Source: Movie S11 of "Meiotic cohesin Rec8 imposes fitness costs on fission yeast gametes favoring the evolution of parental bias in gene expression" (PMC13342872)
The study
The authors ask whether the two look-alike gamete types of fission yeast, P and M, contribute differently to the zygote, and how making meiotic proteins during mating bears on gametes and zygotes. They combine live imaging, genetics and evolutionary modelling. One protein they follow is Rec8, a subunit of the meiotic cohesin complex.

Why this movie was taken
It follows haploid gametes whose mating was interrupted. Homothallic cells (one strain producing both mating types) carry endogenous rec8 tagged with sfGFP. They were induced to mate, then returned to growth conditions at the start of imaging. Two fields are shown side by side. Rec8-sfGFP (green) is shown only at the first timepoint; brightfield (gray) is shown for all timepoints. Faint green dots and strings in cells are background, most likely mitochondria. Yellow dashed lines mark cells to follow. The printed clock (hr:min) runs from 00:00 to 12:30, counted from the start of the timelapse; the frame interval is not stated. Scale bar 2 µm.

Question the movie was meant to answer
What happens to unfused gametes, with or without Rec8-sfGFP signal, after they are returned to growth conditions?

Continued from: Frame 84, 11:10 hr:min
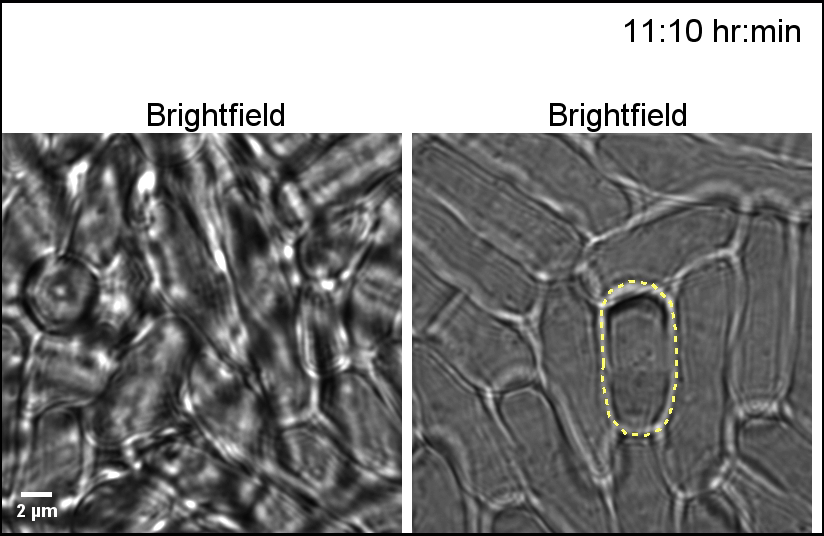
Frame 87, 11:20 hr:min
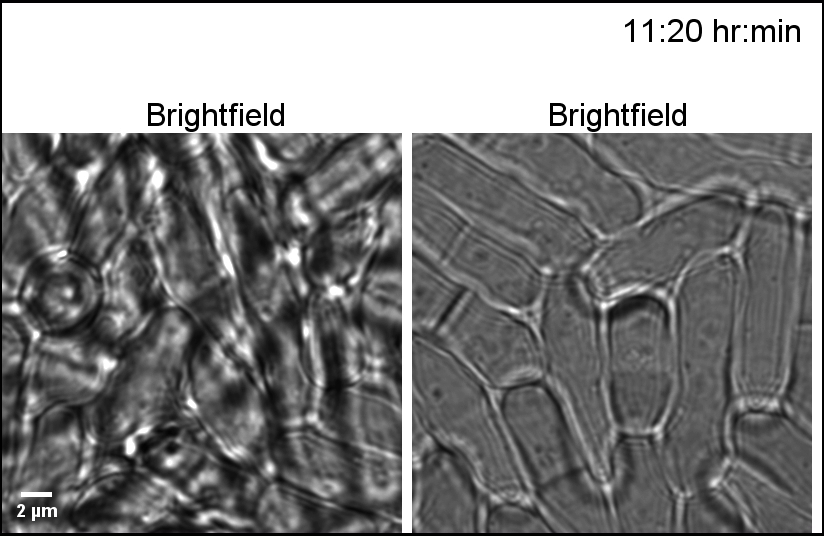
Mitotic division continues around the strongly Rec8-labelled lineage, with neighbouring rods entering cytokinesis nearly together. The septum suspected at 11:10 in the oblique rod on the far left is now thick and dark, confirming division. The rod lying alongside it has gained a fine transverse line about 6 µm from its end, probably a younger septum. In fission yeast, such thickening reflects glucan synthases building secondary septa on either side of the primary one. Similar timing may mean these rods are related.

The formerly outlined descendant stays smooth and intact. Its lower third looks darker across a faint boundary, but that could be tilt or an overlapping neighbour rather than a septum, especially in a cell only about 9 µm long.

In the weakly labelled field, a faint oblique line newly crosses one central rod, a possible septum that overlap could also mimic. The upright-looking cell persists with multiple rings, probably from focus, and the lysed gamete shows no recovery.

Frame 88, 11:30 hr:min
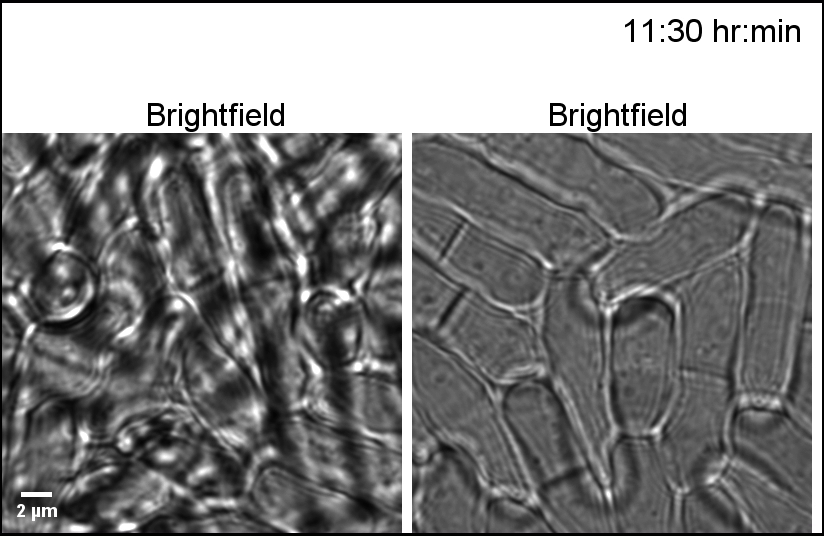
Cells around the strongly Rec8-labelled lineage are entering cytokinesis in a cluster, so crowding has not yet stopped the mitotic cycle. The fine line in the second oblique rod is now dark and sharp, confirming a young septum, and a thin line newly crosses the rod beside the formerly outlined descendant. A line near the lower edge also darkens, while a faint one in the tall outer rod is only a possible septum. Several divisions close together would fit related cells reaching division size at similar times. The descendant itself stays intact and undivided: the boundary across its lower third has faded, favouring tilt or overlap over a septum.

In the weakly labelled field, the central rod's oblique line persists and darkens, supporting a septum; a similar line appears in the rod alongside. Nearby, a rod-like profile gives way to a rounded one about 5 µm long, probably a cell tipping upright under compression. The lysed gamete shows no recovery.

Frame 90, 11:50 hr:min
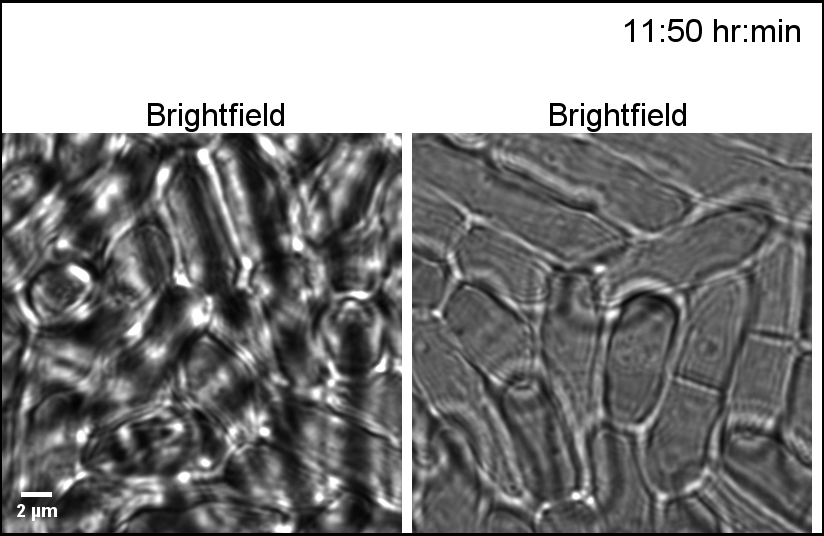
The cluster of septating cells around the strongly Rec8-labelled lineage is now completing cytokinesis, showing that mitotic cycling persists late in regrowth. One oblique rod on the far left separates by 11:40 and the other by 11:50, their daughters rounding at the new ends; the septum near the lower edge also cleaves by 11:40. These separations fit the earlier 20-30 minute interval and probably reflect septum digestion followed by turgor-driven bulging. The line in the tall outer rod sharpens into a clear septum by 11:50, confirming a division I had left uncertain, while the septum beside the formerly outlined daughter thickens. That daughter stays smooth, undivided and about 8.5-9 µm long six hours after its birth. Crowding alone does not easily explain this, because equally crowded neighbours divide.

In the weakly labelled field, transverse lines sharpen in two neighbouring rods at 11:40, then give way to bright notches, probably paired cleavages. The granular profile below spreads into a clearer oval about 9 µm long. It may be the dead gamete's remains refocused as the layers shift, or a second granular, possibly dying, cell, and is not evidence of recovery.

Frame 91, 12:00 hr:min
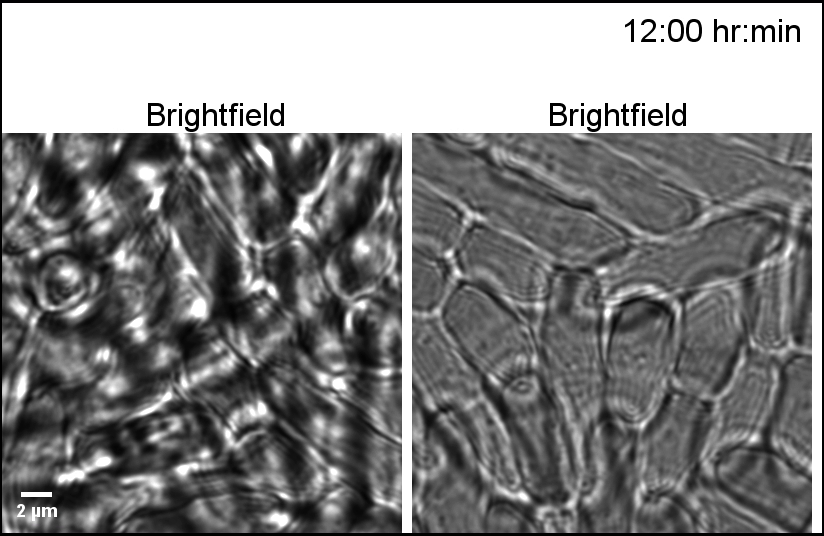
Cells around the strongly Rec8-labelled lineage finish two more divisions, so cytokinesis still runs to completion 12 hours after growth conditions returned. The rod beside the formerly outlined daughter, whose septum first appeared by 11:30, has now separated: its straight septum is replaced by a rounded upper end and a narrower lower end. The tall outer rod, clearly septated at 11:50, has split too, and its daughters' ends are offset sideways. Septum digestion probably let turgor bulge the new ends, and the daughters then slid past each other. The formerly outlined daughter stays smooth and undivided, and its lower end looks more tapered, probably because these neighbours squeeze or tilt it.

In the weakly labelled field, rods swing and overlap abruptly, probably as packing stress is released after the suspected paired cleavages. The upright-looking cell persists, but the larger rounded profile nearby is lost, presumably displaced or defocused rather than lysed. The granular oval blurs again, giving no sign of recovery.

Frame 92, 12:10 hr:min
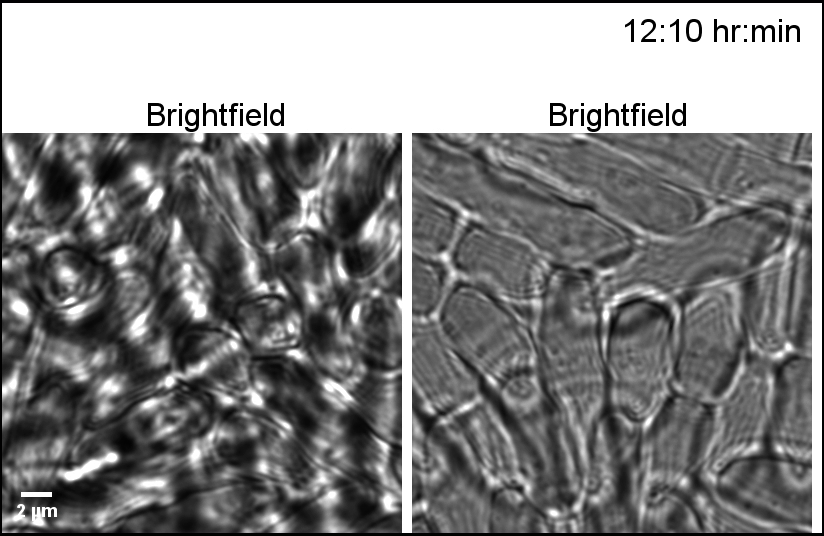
Crowded rods in the weakly labelled field continue to buckle out of their layer, with the central cells yielding abruptly. Where overlapping rods and oblique walls lay at 12:00, two compact profiles about 4-4.5 µm across now have crisp outlines: one squarish with granular contents, the other crossed by a bright band. Their near-rod width suggests short daughters swung upright and seen end-on, probably as septum cleavage frees cells held under compression. The band could be an overlapping wall, so I do not count it as a septum, and the granules may be refocused organelles rather than a sign of lysis. The earlier upright-looking cell persists, and the granular oval below shows no recovery.

In the strongly labelled field, the formerly outlined daughter stays smooth and undivided. Its upper rim is darker and thicker, supporting further tilt. The recently separated daughters of its neighbours settle against the cells around them, and no new septum is unambiguous.

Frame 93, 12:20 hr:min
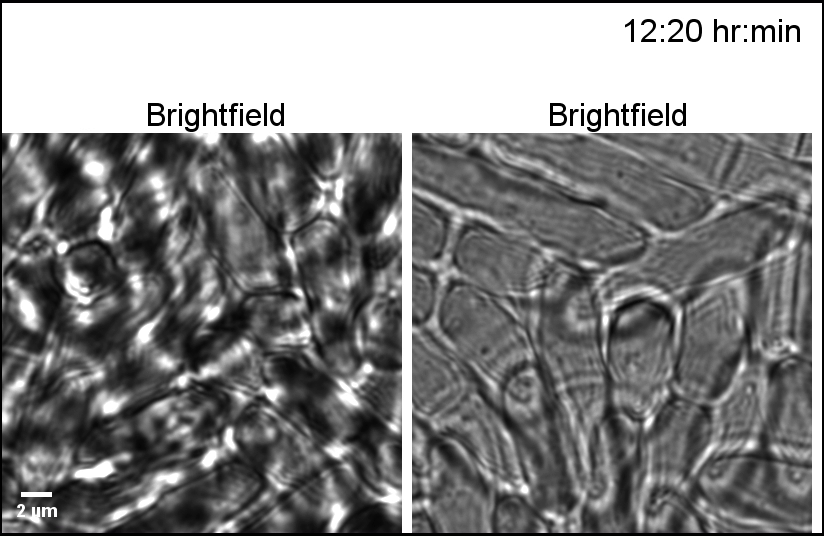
Growth pressure keeps rearranging the crowded cells in the weakly labelled field, and one rod now shows how a compact profile there fits in. An oblique rod comes into clearer view above the squarish profile, meeting it across a straight wall about 3.5-4 µm long, roughly one rod width. My reading of that profile as an upright daughter now looks less secure: it may be a short compartment or sister lying end to end with this rod, although a flattened contact would look the same. The band-crossed profile loses its crisp outline, probably by tilting or slipping out of focus. The granular oval shows no recovery.

The formerly outlined daughter in the strongly labelled field remains intact and undivided. Curved end-like outlines sharpen within the rods to its left, suggesting that cells are starting to overlap there too. Close-set transverse lines become clearer in an upper outer rod, a possible septum or overlapping wall. No cell there visibly collapses.

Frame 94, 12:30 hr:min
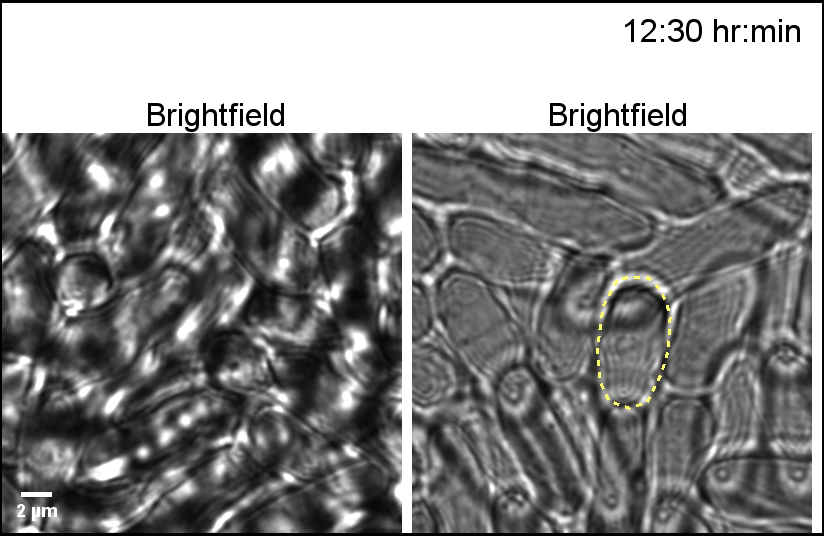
The strongly Rec8-labelled gamete ends the movie with a surviving daughter that has never divided: the final outline marks the same smooth, intact cell first outlined at 06:00, still about 8.5 µm long after 6.5 hours. Neighbours went from one septum to the next in about 3.5 hours or less. Abundant Rec8 therefore did not commit an unfused gamete to meiosis or immediate death, since it regrew and completed one mitosis, but this daughter did not resume normal proliferation. Residual Rec8 or other meiotic proteins disturbing that first mitosis could explain the stall; tilting and compression hide some growth and are alternatives. Neither Rec8 loss nor chromosome segregation was imaged. The weakly labelled gamete's lysis is equally unexplained, and two cells cannot establish a dose effect.

Nearby, the close-set lines in the upper outer rod open into a patterned gap between two ends, probably a cleaved septum.

In the weakly labelled field, the straight wall above the squarish profile becomes a curved end, fitting either septum cleavage with turgor bulging or a slipping contact. A round profile about 4.5 µm across appears beside it, probably another cell tipping upright. The granular oval shows no recovery.

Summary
Starved fission yeast gametes leave the mitotic cycle, mate and normally use Rec8 only after fusion, when meiosis begins. At 00:00 both followed, apparently unfused gametes already held nuclear Rec8-sfGFP, one weakly and one strongly. Returned to growth conditions, both enlarged by 01:50 and extended as polarised rods by 03:50-05:30, probably as growth signalling revived biosynthesis and tip growth. The strongly labelled gamete laid a medial septum by 05:50. All later outlines (06:00 to 12:30) mark one and the same daughter, which stayed intact at about 8-10 µm and never divided again in 6.5 hours. The weakly labelled gamete showed a faint septum at 06:20, then shrank and turned granular by 06:30, consistent with lysis, and never recovered. Neighbours septated and separated repeatedly, one line with a cycle of about 3.5 hours. Division continued to about 12:00 while crowding made rods slide, overlap and tip upright. Rec8 was imaged only at the start, so its loss or dilution was not observed.

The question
The movie answers partly. Unfused gametes that have made Rec8 can resume growth and enter a first division, but neither followed one went on to proliferate visibly: one lysed as it septated, and the outlined daughter of the other stalled. Its sister lengthened, with no septum seen before it left view. A slender neighbour without nuclear signal at 00:00 septated at 05:30, and its daughter septated again by 09:00. This contrast fits a cost of having made Rec8 or other meiotic proteins, but two cells cannot prove it. A strongly labelled, unoutlined neighbour in the other field septated by 05:20 and separated by 05:50 with intact daughters, so failure at the first division is not inevitable and no dose effect is supported. Full fusion status, mating type and Rec8 loss were not tested here; in a companion movie with an M-cell marker, the unfused Rec8-positive gamete is P.

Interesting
The strongly labelled gamete's daughter stalled while equally crowded neighbours divided. Residual Rec8 might have disturbed the first mitosis; in growing cells, ectopic Rec8 is reported to cause abnormal chromosome segregation [PMC5807050]. Confidence in the missing division is good, in the cause low, because tilt and compression could hide growth. Imaging Rec8 and histone throughout in sparse cells, with and without rec8, would test it.

The weakly labelled gamete lost both compartments together minutes after its septum appeared. This could mean wall failure during cytokinesis, a wall thinned at an earlier mating contact, chromosome missegregation or crowding. The timing is secure, the cause is not. Septum, wall and membrane markers would separate these.

The large cell with strong diffuse Rec8 at 00:00 filled with spore-like bodies by about 03:30, with no outgrowth while it stayed in view. This may mean that a fused zygote stays committed to meiosis where gametes can still turn back. Confidence is moderate for spores, low for where commitment falls. Restoring nutrients at defined times after fusion would test it.

The weakly labelled gamete had a small bright Rec8 spot at the edge of its nuclear haze. A companion movie shows the same haze and spot in an unfused P gamete, so it may be real, possibly clustered centromeres loading Rec8 before fusion. Kinetochore and spindle-pole markers would test this.

